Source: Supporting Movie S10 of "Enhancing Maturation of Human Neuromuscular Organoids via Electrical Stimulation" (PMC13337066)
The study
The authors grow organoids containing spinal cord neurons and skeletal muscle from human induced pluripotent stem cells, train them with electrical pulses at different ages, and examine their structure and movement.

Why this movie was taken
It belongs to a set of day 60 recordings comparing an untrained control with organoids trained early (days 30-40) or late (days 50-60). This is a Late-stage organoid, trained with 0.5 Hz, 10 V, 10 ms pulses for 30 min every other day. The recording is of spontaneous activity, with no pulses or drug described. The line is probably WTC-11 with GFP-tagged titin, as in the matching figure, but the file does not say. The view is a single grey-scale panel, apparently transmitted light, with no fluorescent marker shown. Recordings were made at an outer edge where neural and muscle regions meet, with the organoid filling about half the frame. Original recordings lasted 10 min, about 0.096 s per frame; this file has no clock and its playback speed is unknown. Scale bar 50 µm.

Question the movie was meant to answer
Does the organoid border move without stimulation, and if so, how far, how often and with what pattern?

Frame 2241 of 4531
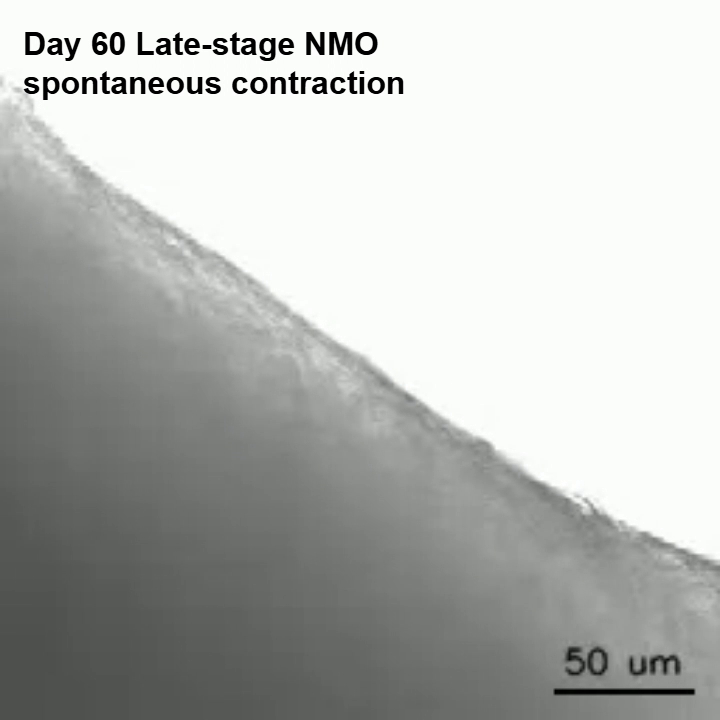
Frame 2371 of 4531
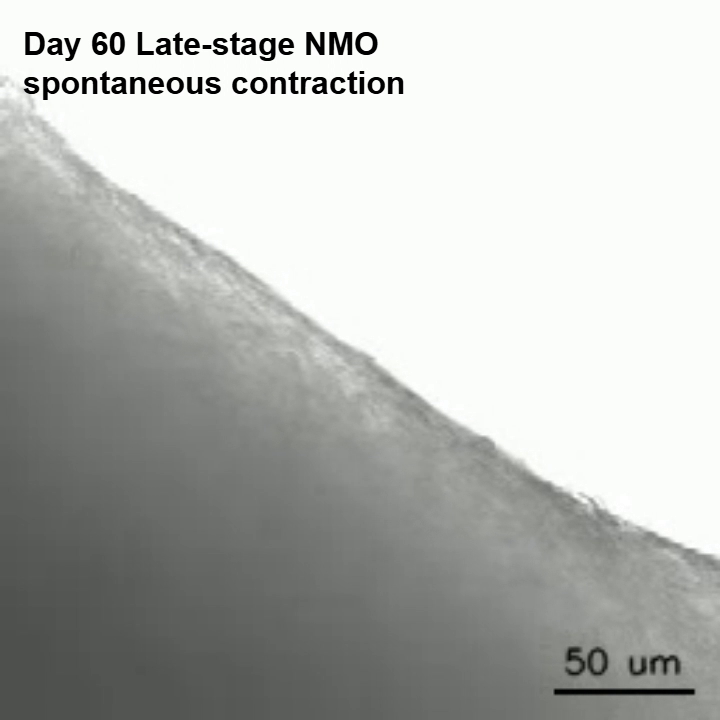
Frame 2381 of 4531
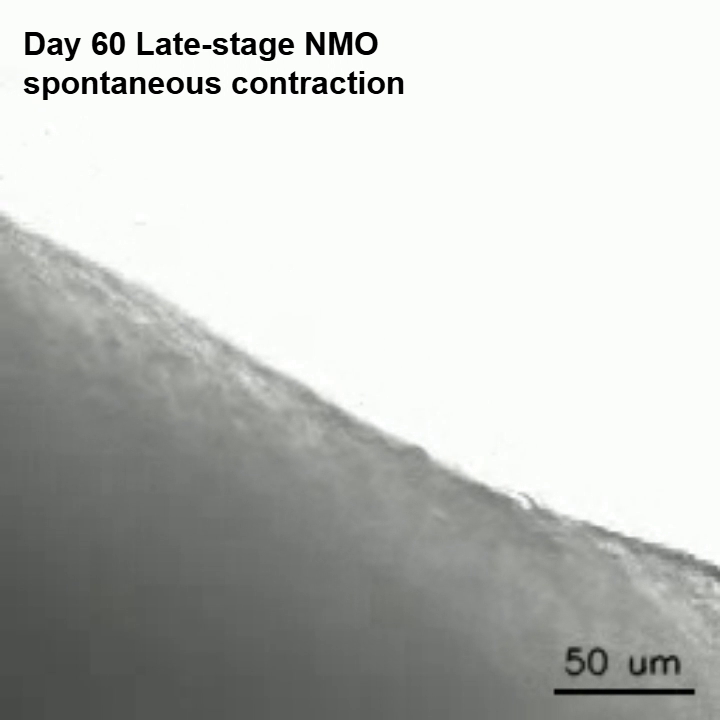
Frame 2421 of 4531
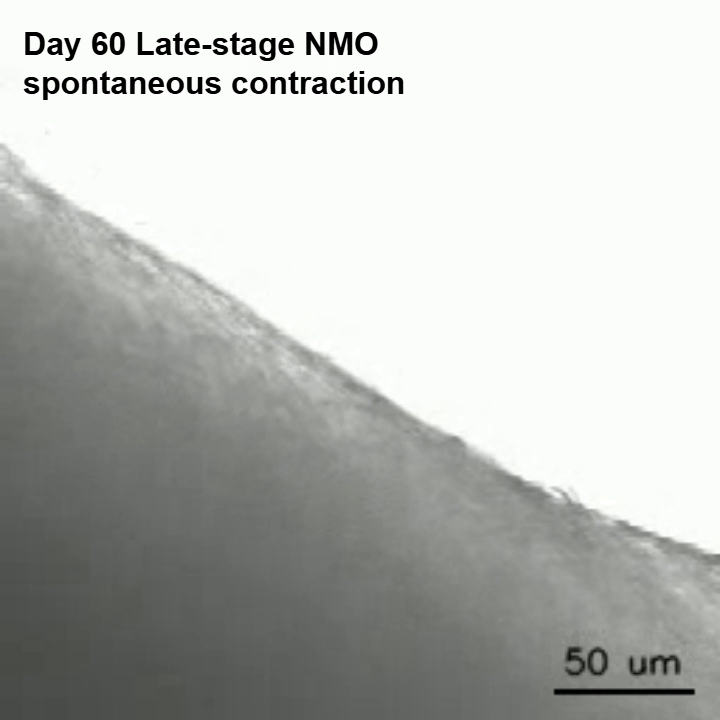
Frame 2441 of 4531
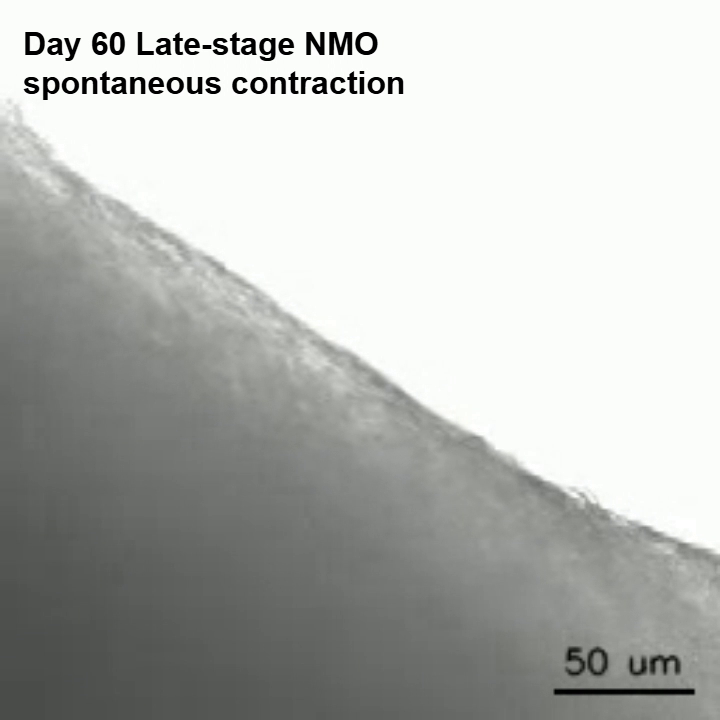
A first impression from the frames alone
The large pull looks like a near-rigid turn of the organoid about a point deep beneath the strands. Seen: reading the contact sheets by eye, three successive rim segments (far end to bump, bump to strands, strands to frame edge) all tilt by a similar amount, roughly 5-6 degrees, and bump-strand spacing is unchanged. The strands slide almost purely along one direction, while the far end also drops inward. Inference: these displacements fit one small rotation about a pivot very roughly 150-200 µm inside the organoid beneath the strands. The larger travel at the far end may then be lever-arm geometry, so it need not mean that force arises there, as my notes proposed. A body with no attachment cannot turn itself lastingly by internal shortening. Muscle elsewhere would have to pull or push on an attachment, the dish floor or another lobe. The same geometry also suits an external disturbance, so border displacement in this movie may report whole-body swing rather than local contractile strain.

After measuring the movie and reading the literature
Organoid's biggest "contraction" is mostly a whole-edge swing
In this one recording the organoid's single large spontaneous pull moves the visible edge by 20-34 µm as one nearly rigid piece that turns about 5 degrees and mostly swings back, whereas two of three measured pulls in another organoid clearly shortened its edge, so edge displacement alone does not say how much the visible tissue contracted.

First, what could not be tested: the cause. There is no calcium signal, muscle marker, whole-organoid view or fixed background mark for this event, and the paper's figures could not be opened.

Muscle contraction should shorten tissue. In the one large pull of this one Late-stage organoid (1 of 1 event) the visible part hardly shortens. Between frames 2369 and 2385 the edge travels 20-34 µm, yet a turn of 5.3 degrees plus a shift accounts for the motion to 0.4-0.65 µm, while a pure shift leaves 7 µm. Three rim segments turn by 5.3, 5.5 and 5.5 degrees. The first reader's eye estimate was right.

The rigidity is near, not exact. A synthetic rigid turn leaves 0.25-0.33 µm and a synthetic 2 % local shortening 0.70-0.77 µm, so the measured 0.65 µm allows about 2 % local strain. Six of 31 rim points were outliers in the tightest fit, and deeper rows fit worse, 1.1-1.4 µm. The last third reads -2.1 % at 2377. Still, uniform shortening of several percent is excluded.

The same method does see strain elsewhere. In the Early-stage movie S9, two of three fitted pulls shorten by 3.0-4.2 %, and in one the two halves of the rim turn in opposite directions. The third S9 pull, 14-17 µm, is itself nearly rigid and mainly translates. So near-rigid pulls may not be peculiar to S10, and no difference between training groups follows. Small movements of the untrained organoid S8 also fit a rigid motion, but at 1-5 µm this says little. S13 defeated the tracker.

The reader's geometry needs two corrections. The overall pivot lies about 240 µm below the strands, off-frame, not 150-200 µm. It also shifts by well over 100 µm from step to step, which meets the reader's own refutation test for a fixed hinge. During the return the right third turns back ahead of the rest by about 1 degree. Loss of deep-texture correlation suggests some roll out of plane.

Contraction outside the field with elastic return is my best guess, about 65 %. The edge comes back in steps to near its earlier pose. A knock or slip in the thin medium remains possible.

The paper scores border shift from frame zero as displacement upon contraction and de-trends slow drift; I found no rigid-versus-strain separation in the text read. That displacement is not strain is already standard in cardiac tissue analysis (PMC10965069). What is left is a measured caution about one recording. It does not overturn the paper's group comparison, which rests on 13-14 organoids per group.

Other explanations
1. External disturbance (knock, medium shift, slip on the dish), about 20 %. For: near-rigid motion, single event, drift throughout, only about 50 µL medium. Against: staged return over tens of frames to near the earlier pose. Not testable: no fixed background mark; the dark specks uncovered by the pull vanish between 2417 and 2425 and look like codec residue.
2. Out-of-plane roll as the main cause, about 8 %, and probably a contributor: deep-patch correlation falls from 0.95 to 0.82, interior texture changes, inner scale 1.006-1.009. A pure roll would not give a near-uniform in-plane turn.
3. Local contraction of the visible rim as the main cause, about 6 %. Against: net strain about 1 %, where the method reads 3.0-4.2 % in two S9 pulls. For: residuals match about 2 % local shortening, and the end third reads -2.1 % at 2377.
4. Tracking, scan or codec artefact, about 1 %: synthetic and static controls and successive consistent frames speak against it.

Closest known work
Nearest paper opened: PMC10965069 MicroBundleCompute (keyword passages). Same: brightfield marker tracking that derives strain separately from displacement and re-references each beat because of drift. Differs: tethered cardiac microbundles, and its 'rotation' is image alignment, not tissue turning.
PMC13337066 (opened, source): counts such border shifts as contraction displacement; no rigid/strain split found.
Abstract only: PMC6224482, motion versus deformation in contracting hearts; PMC12119561, rigid heart motion as an error in ECG imaging.
Left as new: one measured example of a near-rigid swing in a free neuromuscular organoid. The search was small (five queries), so absence from print is weakly supported.

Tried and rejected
- First full-movie chain mis-tracked 2385 (rms 4 µm, -6.7 deg) because patches slid along the rim; discarded and redone with a better starting guess.
- First cross-movie fit returned nothing (search window smaller than template); fixed in a check.
- Affine fits on a thin strip are ill-conditioned and were not used.
- Slow drift as the same turn in reverse: rejected, mostly translation, rotation only about 0.6 deg over 2369 frames.
- S13 fits (rms 6-9 µm) are tracking failures, not strain.
- S9's biggest pulls: 2841 and 1857 failed, 769 not attempted; judged by eye only.
- Not run or not possible: strain map of the whole organoid, stage-motion test, calcium or muscle marker, undecoded frames between 2377 and 2385.

